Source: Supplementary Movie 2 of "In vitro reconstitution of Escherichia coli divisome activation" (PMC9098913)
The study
The authors put purified E. coli cell division proteins on glass-supported lipid bilayers and film them by TIRF microscopy, to study how the membrane anchor FtsA, wild type or the mutant R286W, works with FtsZ filaments and with the cytoplasmic peptide of FtsN. There are no cells.

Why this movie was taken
It compares the dynamics of FtsZ and wild-type FtsA at four FtsA concentrations. The four columns are 0.1, 0.2, 0.4 and 0.8 µM FtsA, left to right; FtsZ is always 1.25 µM. Top row, grey: Alexa488-FtsZ. Bottom row, green: Cy5-FtsA. According to the text and the matching figure panels, these are differential movies: intensities of consecutive frames are subtracted, so signal marks growing ends of filament bundles rather than all the protein present. Micrograph contrast was adjusted for display. Acquired at 2 s per frame; the printed clock runs from 00:00 to 16:26 min. Scale bars 5 µm.

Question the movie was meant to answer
How do the changing FtsA and FtsZ signals relate to each other in space and time, and does this depend on FtsA concentration?

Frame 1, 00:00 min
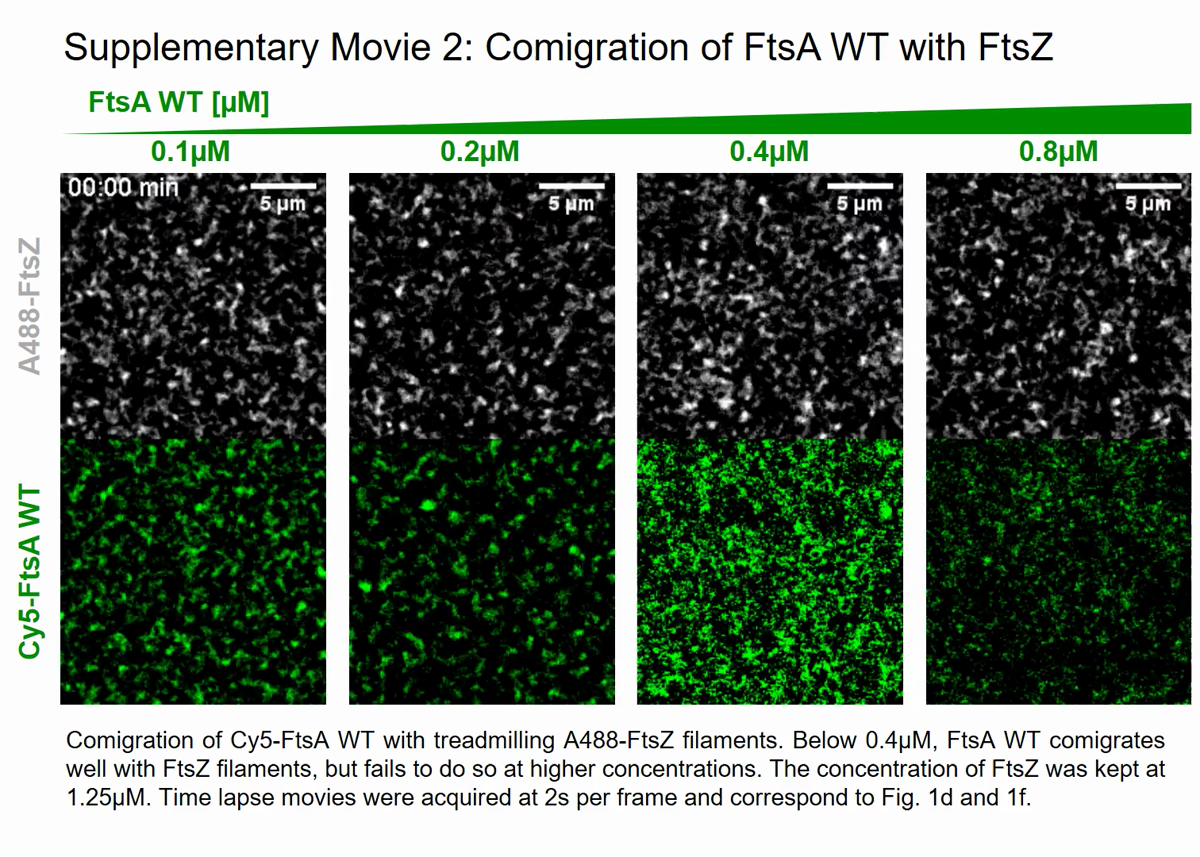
FtsZ, a tubulin homologue, polymerises with GTP into filaments that treadmill, adding subunits at one end and losing them at the other, so the polymer pattern travels although subunits within it stay put. It cannot bind lipid itself. FtsA, an actin homologue, grips FtsZ's C-terminal tail and inserts an amphipathic helix into the bilayer; in cells it also links FtsZ to later division proteins such as FtsN. The experiment asks whether FtsA's own binding and release follow FtsZ's growing ends, and whether crowding the membrane with FtsA breaks that link.

FtsZ is already assembled and gaining subunits on all four membranes, since its growth signal forms short patches and strands throughout. At 0.1 and 0.2 µM, FtsA's gains form discrete patches of similar size, as expected if it is recruited where filaments grow. At 0.4 and especially 0.8 µM, FtsA gains are a finer, grainier speckle that poorly resembles the FtsZ pattern above, although FtsZ still grows there. Probably much FtsA exchanges away from growing ends or self-associates on the membrane; low signal-to-noise could contribute. With contrast adjusted and differences displayed, brightness cannot rank FtsA amounts, and one frame cannot yet show comigration.

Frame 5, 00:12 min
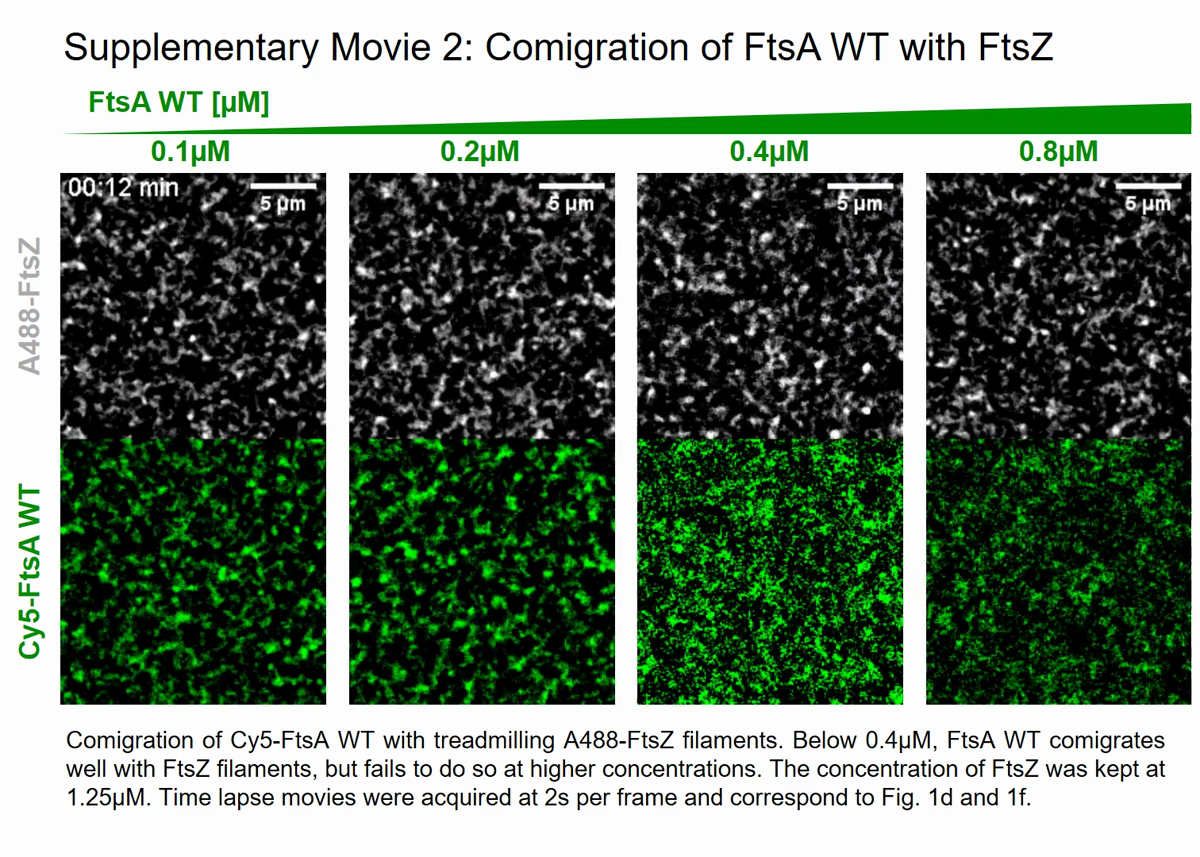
FtsZ is replacing its growth sites on all four membranes: most patches survive about 2 s, but few of the starting patches can be matched after 12 s. Treadmilling explains this pace. Single reconstituted FtsZ filaments grow and move at about 55 to 60 nm/s [PMC5979038], so 12 s would carry a growing end well beyond its own patch, while other filaments start or stop.

At 0.1 and 0.2 µM, FtsA's gains rearrange on the same timescale and lie where FtsZ grows far more often than chance: the two patterns correlate at about 0.6 and 0.5 (0 is chance), once a small offset between the 0.2 µM channels is allowed for. This favours comigration. At 0.2 µM, both proteins' gains also become more widespread, but that whole field dims and then brightens in both channels here, so it need not mean extra binding.

At 0.4 and 0.8 µM, FtsZ keeps remodelling while FtsA remains speckled and correlates with it at only 0.3 and 0.2, so stalled FtsZ does not explain the mismatch. FtsA's exchange is probably less tied to FtsZ's growth there. FtsZ's brief surge at 0.4 µM, up to 00:09, also comes with whole-field brightening. The stronger 0.8 µM FtsA signal could reflect more binding, noise or a small brightness change.

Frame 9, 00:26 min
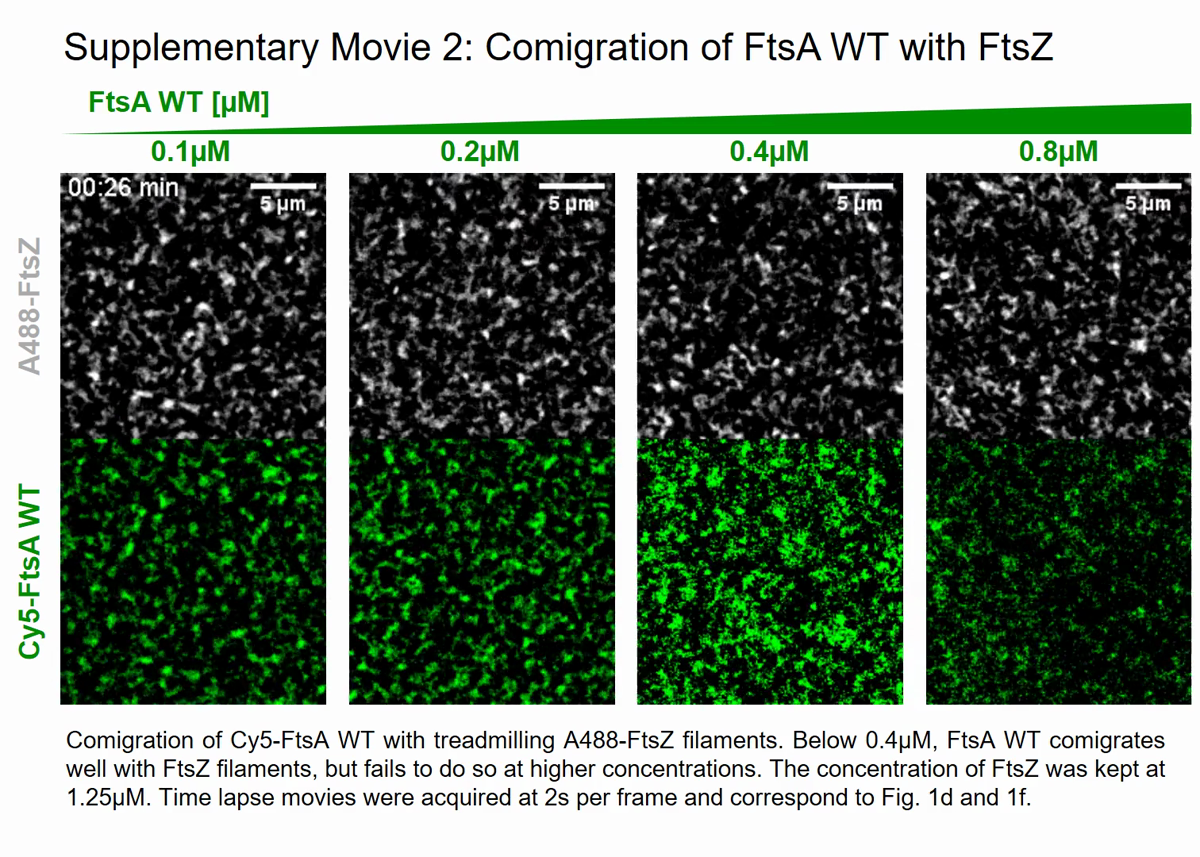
FtsZ keeps treadmilling on all four membranes over these 14 s, and most of its growth patches and strands have been replaced. Its growth signal at 0.4 µM FtsA sinks to about half its earlier level by 00:19 and largely recovers by 00:26. The whole FtsZ field brightens and then dims over the same seconds in the unsubtracted movie of these membranes, so this is probably a passing focus or illumination change rather than a pause in polymerisation.

At 0.1 and 0.2 µM, FtsA's gains are renewed at a similar pace and stay in short, FtsZ-sized patches. That fits FtsA repeatedly binding the fresh C-terminal tails that each growing filament exposes.

At 0.8 µM, FtsA's gains fade, mostly after 00:18, while FtsZ's remain strong. Unsubtracted, FtsA here is a nearly uniform layer that dims by about 0.5% at this moment, enough to explain the fade without FtsA leaving growing filaments. At 0.4 µM, FtsA's gains look clumpier, yet follow FtsZ's strands only weakly (correlation about 0.3). Most of the excess FtsA therefore stays membrane-bound, perhaps through self-interaction, as filaments turn over, while a minority may still follow them.

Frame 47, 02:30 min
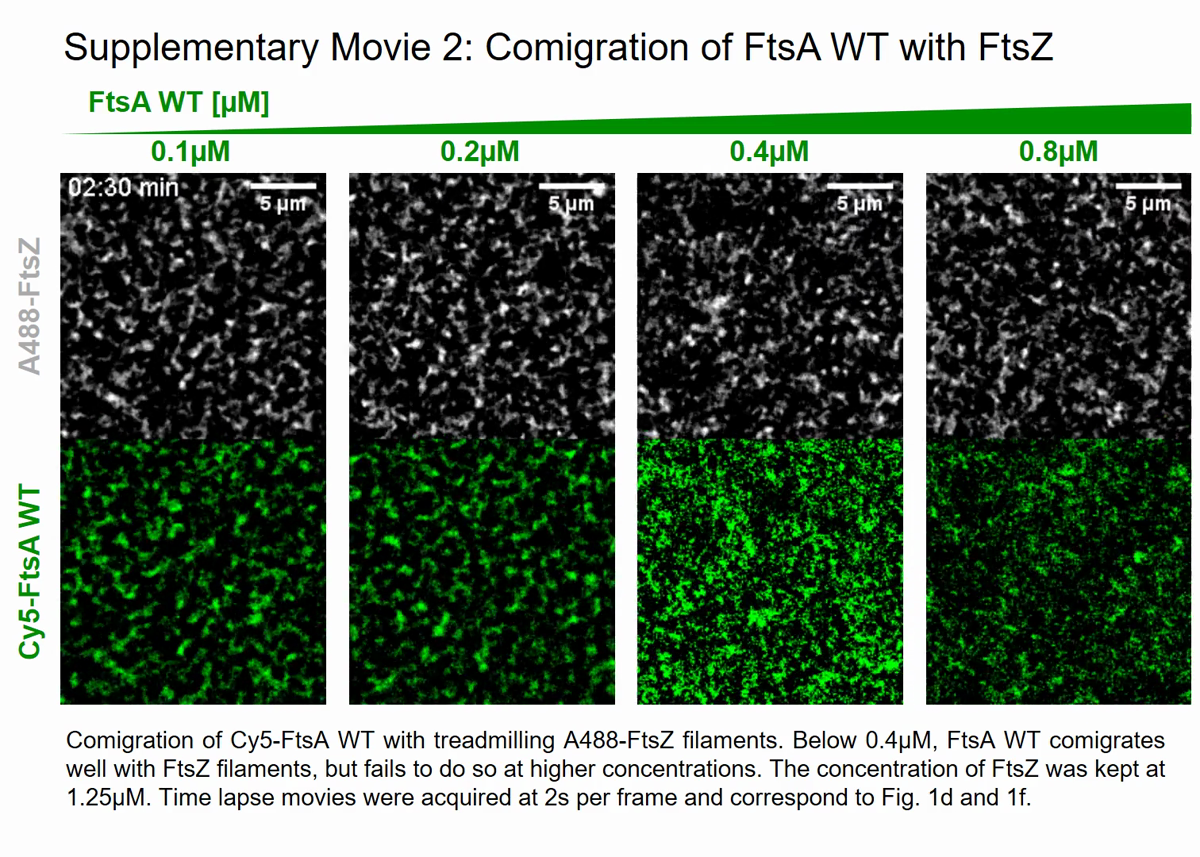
FtsZ holds a treadmilling steady state on all four membranes for these two minutes. Averaged over many patches, its growth sites reappear about 0.75 to 0.8 µm away after 13 s, close to 60 nm/s, at every FtsA concentration. GTP hydrolysis must be feeding this, because patches and strands are continually replaced without coarsening or running down, even at 0.8 µM FtsA. High FtsA therefore does not block FtsZ turnover here.

At 0.1 and 0.2 µM, FtsA's gains shift by the same distance in the same time and stay in FtsZ-sized patches, so FtsA comigrates with growing ends over many rounds of turnover. At 0.4 µM, FtsA wavers: clumps coarser than at the start from about 00:30 to 02:00 give way to finer grain by 02:30. FtsZ's patches narrow a little at the same time, so focus contributes. FtsA's movement with FtsZ is barely detectable here, which suggests that a small share follows filaments over a larger, slower population.

At 0.8 µM, FtsA's gains stay speckled, recovering around 01:28 and weakening again by 02:12, so the earlier fading now looks like fluctuation rather than a trend. No shift at FtsZ's speed stands out.

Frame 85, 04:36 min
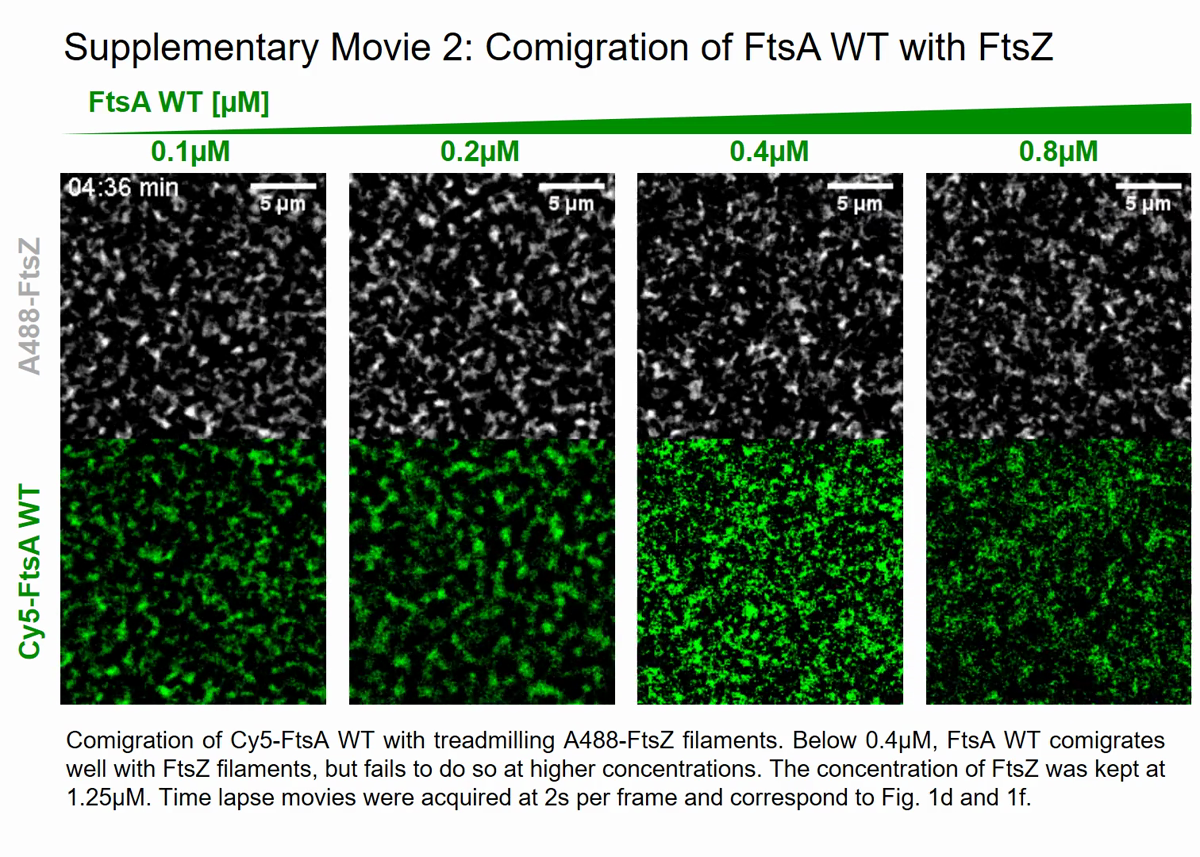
Little changed over these two minutes: FtsZ keeps treadmilling on all four membranes at about 60 nm/s, and FtsA's dependence on concentration persists. At 0.1 and 0.2 µM, FtsA's gains are still renewed as FtsZ-sized patches that shift with FtsZ's. At 0.4 µM they coarsen briefly around 02:55 and then stay mostly granular to 04:36; at 0.8 µM they remain speckle that fluctuates around a slightly rising level.

This persistence argues against slow equilibration, because a mismatch due only to FtsA still settling onto the membrane should shrink over minutes. At 0.4 µM it grows instead: FtsA's correlation with FtsZ falls from about 0.3 at 02:30 to 0.2 by 04:36. Nor is FtsZ simply outnumbered: even at 0.8 µM there is about 1.6 times as much FtsZ in total, although only its assembled, membrane-near tails count. The bilayer also concentrates FtsA in two dimensions, which would favour self-association. In other work, wild-type FtsA forms minirings of 12 subunits on lipid monolayers [PMC5508204]; similar assemblies could hold FtsA on the membrane after filaments leave. These frames cannot resolve them, and noise may still contribute to the speckle.

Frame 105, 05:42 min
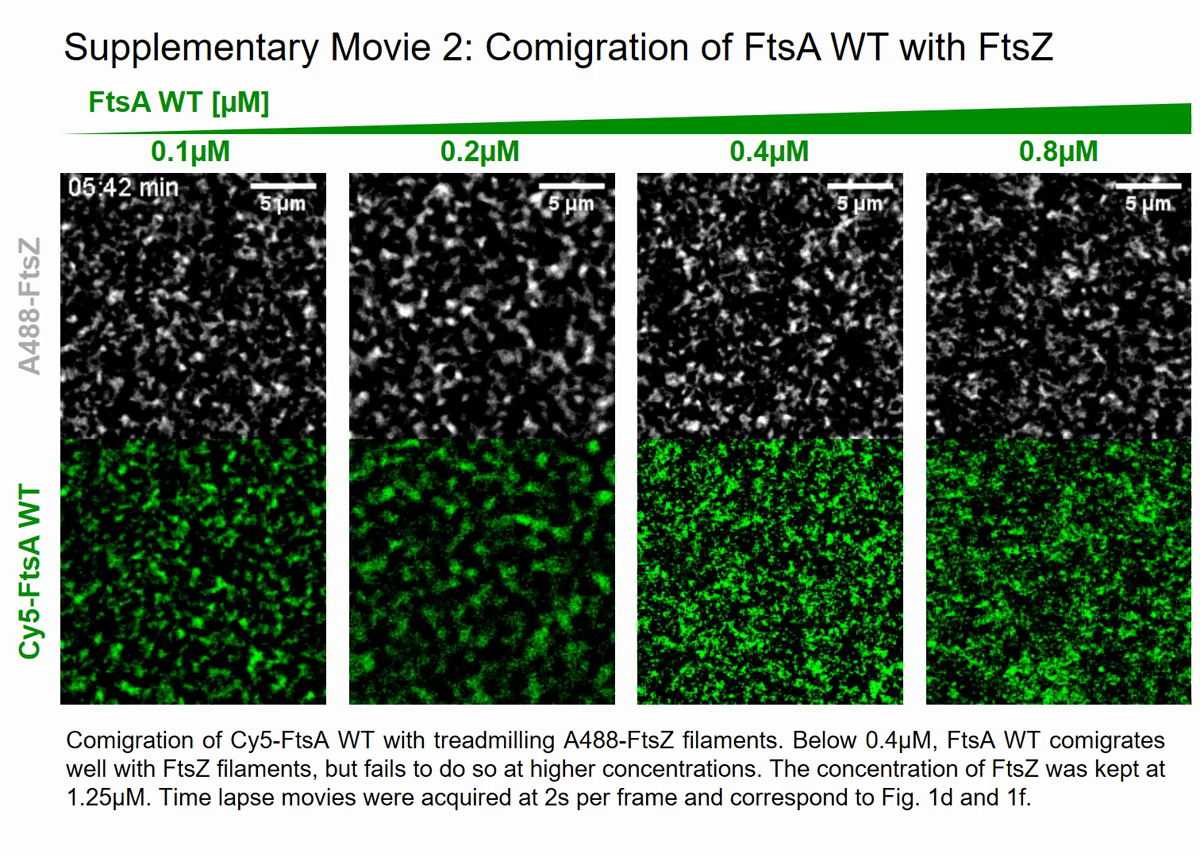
FtsZ keeps treadmilling on all four membranes, and FtsA at low concentration keeps moving with it. At 0.2 µM, both proteins' growth patches broaden by 05:42, FtsA's more than FtsZ's, and some FtsA gains join into short curved streaks. The filaments in the unsubtracted movie of this membrane blur at the same time, so this is defocus rather than bundles thickening or FtsA spreading along them. At 0.1 µM, compact patches simply keep being replaced.

At 0.8 µM, FtsA's gains rise around 05:00 and 05:20, falling between and after, then rise again at 05:42 in zones several micrometres wide. FtsZ's growth shows no matching surges. Here FtsA forms a nearly uniform layer, and each rise coincides with that layer brightening by about half a percent or less over most of the field, each fall with it dimming. The surges therefore report small brightness changes over a dense layer, not waves of FtsA binding. At 0.4 µM, FtsA stays granular without returning to its early clumps, and its correlation with FtsZ has settled near 0.2, so its coupling remains weak but not absent.

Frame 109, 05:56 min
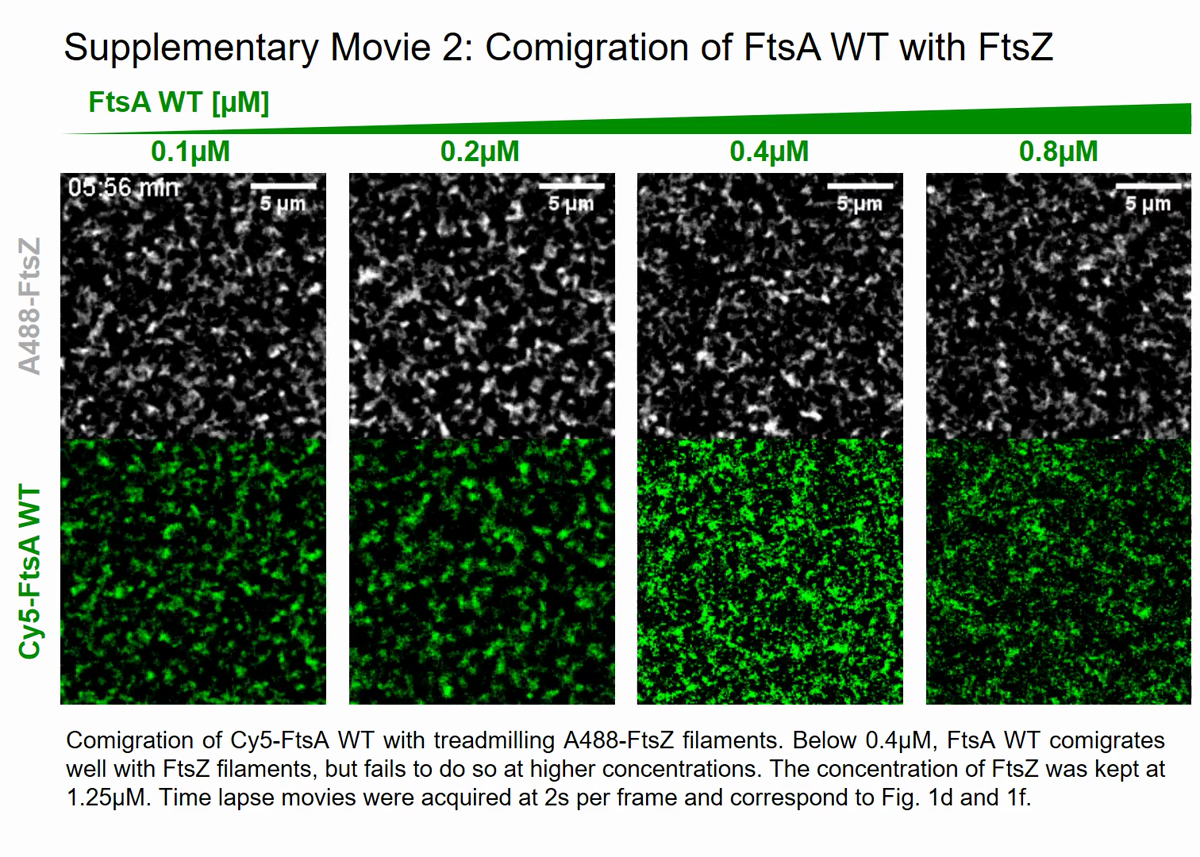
FtsZ treadmilling continues on all four membranes. At 0.2 µM, the broad FtsZ patches and curved FtsA streaks of 05:42 become compact in both channels by about 05:56, as the filaments come back into focus. FtsA's gains again match FtsZ's in size, as at 0.1 µM, consistent with recruitment to newly assembled tails.

At 0.8 µM, FtsA's micrometre-wide zones break up within seconds, leaving weak speckle by 05:56, as the brightening of its layer stops. They were not lasting FtsA domains.

The 0.4 µM membrane gives a local test of what coupling remains. From about 05:46 FtsZ grows at three to four times its average level in one small neighbourhood, probably as several filaments grow there in turn. FtsA's gains rise there at the same time, to about 1.5 times their average and among the highest in the field, although the grain hides this by eye. FtsZ growth therefore still draws some FtsA at this concentration, but the gain is small beside what is already membrane-bound. Slight spill of FtsZ's fluorescence into the FtsA channel could add to it.

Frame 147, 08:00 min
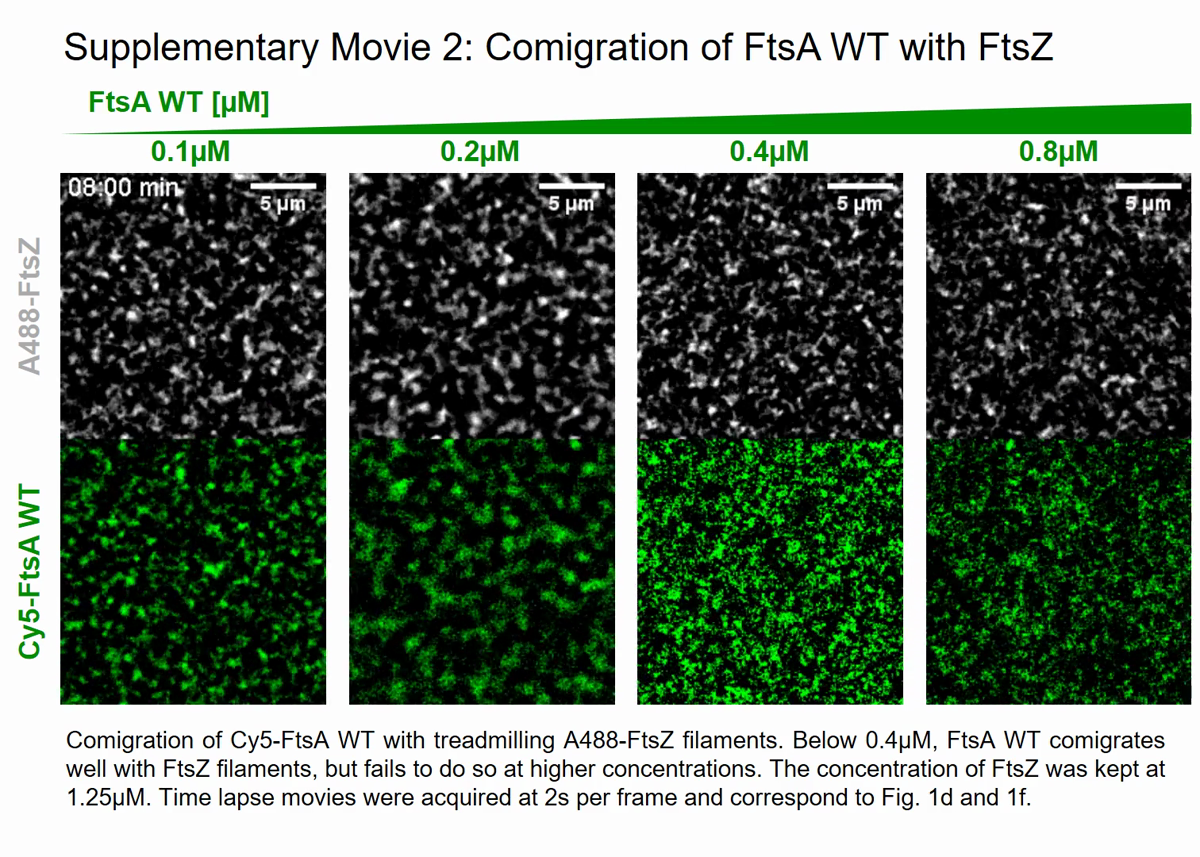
FtsZ keeps treadmilling on all four membranes, with its growth sites replaced throughout these two minutes, and FtsA still follows that pattern closely only at low concentration. At 0.1 µM, FtsA's gains remain compact, FtsZ-sized patches, consistent with continued recruitment to newly assembled filament tails.

At 0.2 µM, FtsA's gains dim from about 06:58 and are broad and faint by 08:00, while FtsZ's patches also broaden. Shared defocus is the likely cause rather than FtsA letting go of FtsZ; bleaching alone would dim the signal without widening it, and the two patterns still correlate at about 0.45. Even in this weak, noisy signal FtsA still forms patches, so low signal alone need not turn an FtsZ-like pattern into the speckle seen at higher concentrations.

At 0.4 µM, FtsA stays granular. At 0.8 µM, its gains rise around 07:15 and 07:42 and fall by 08:00 with no matching surge in FtsZ growth. The FtsA layer as a whole brightens by about 0.4% at each rise and dims at 08:00, so these surges do not show FtsA exchanging on its own.

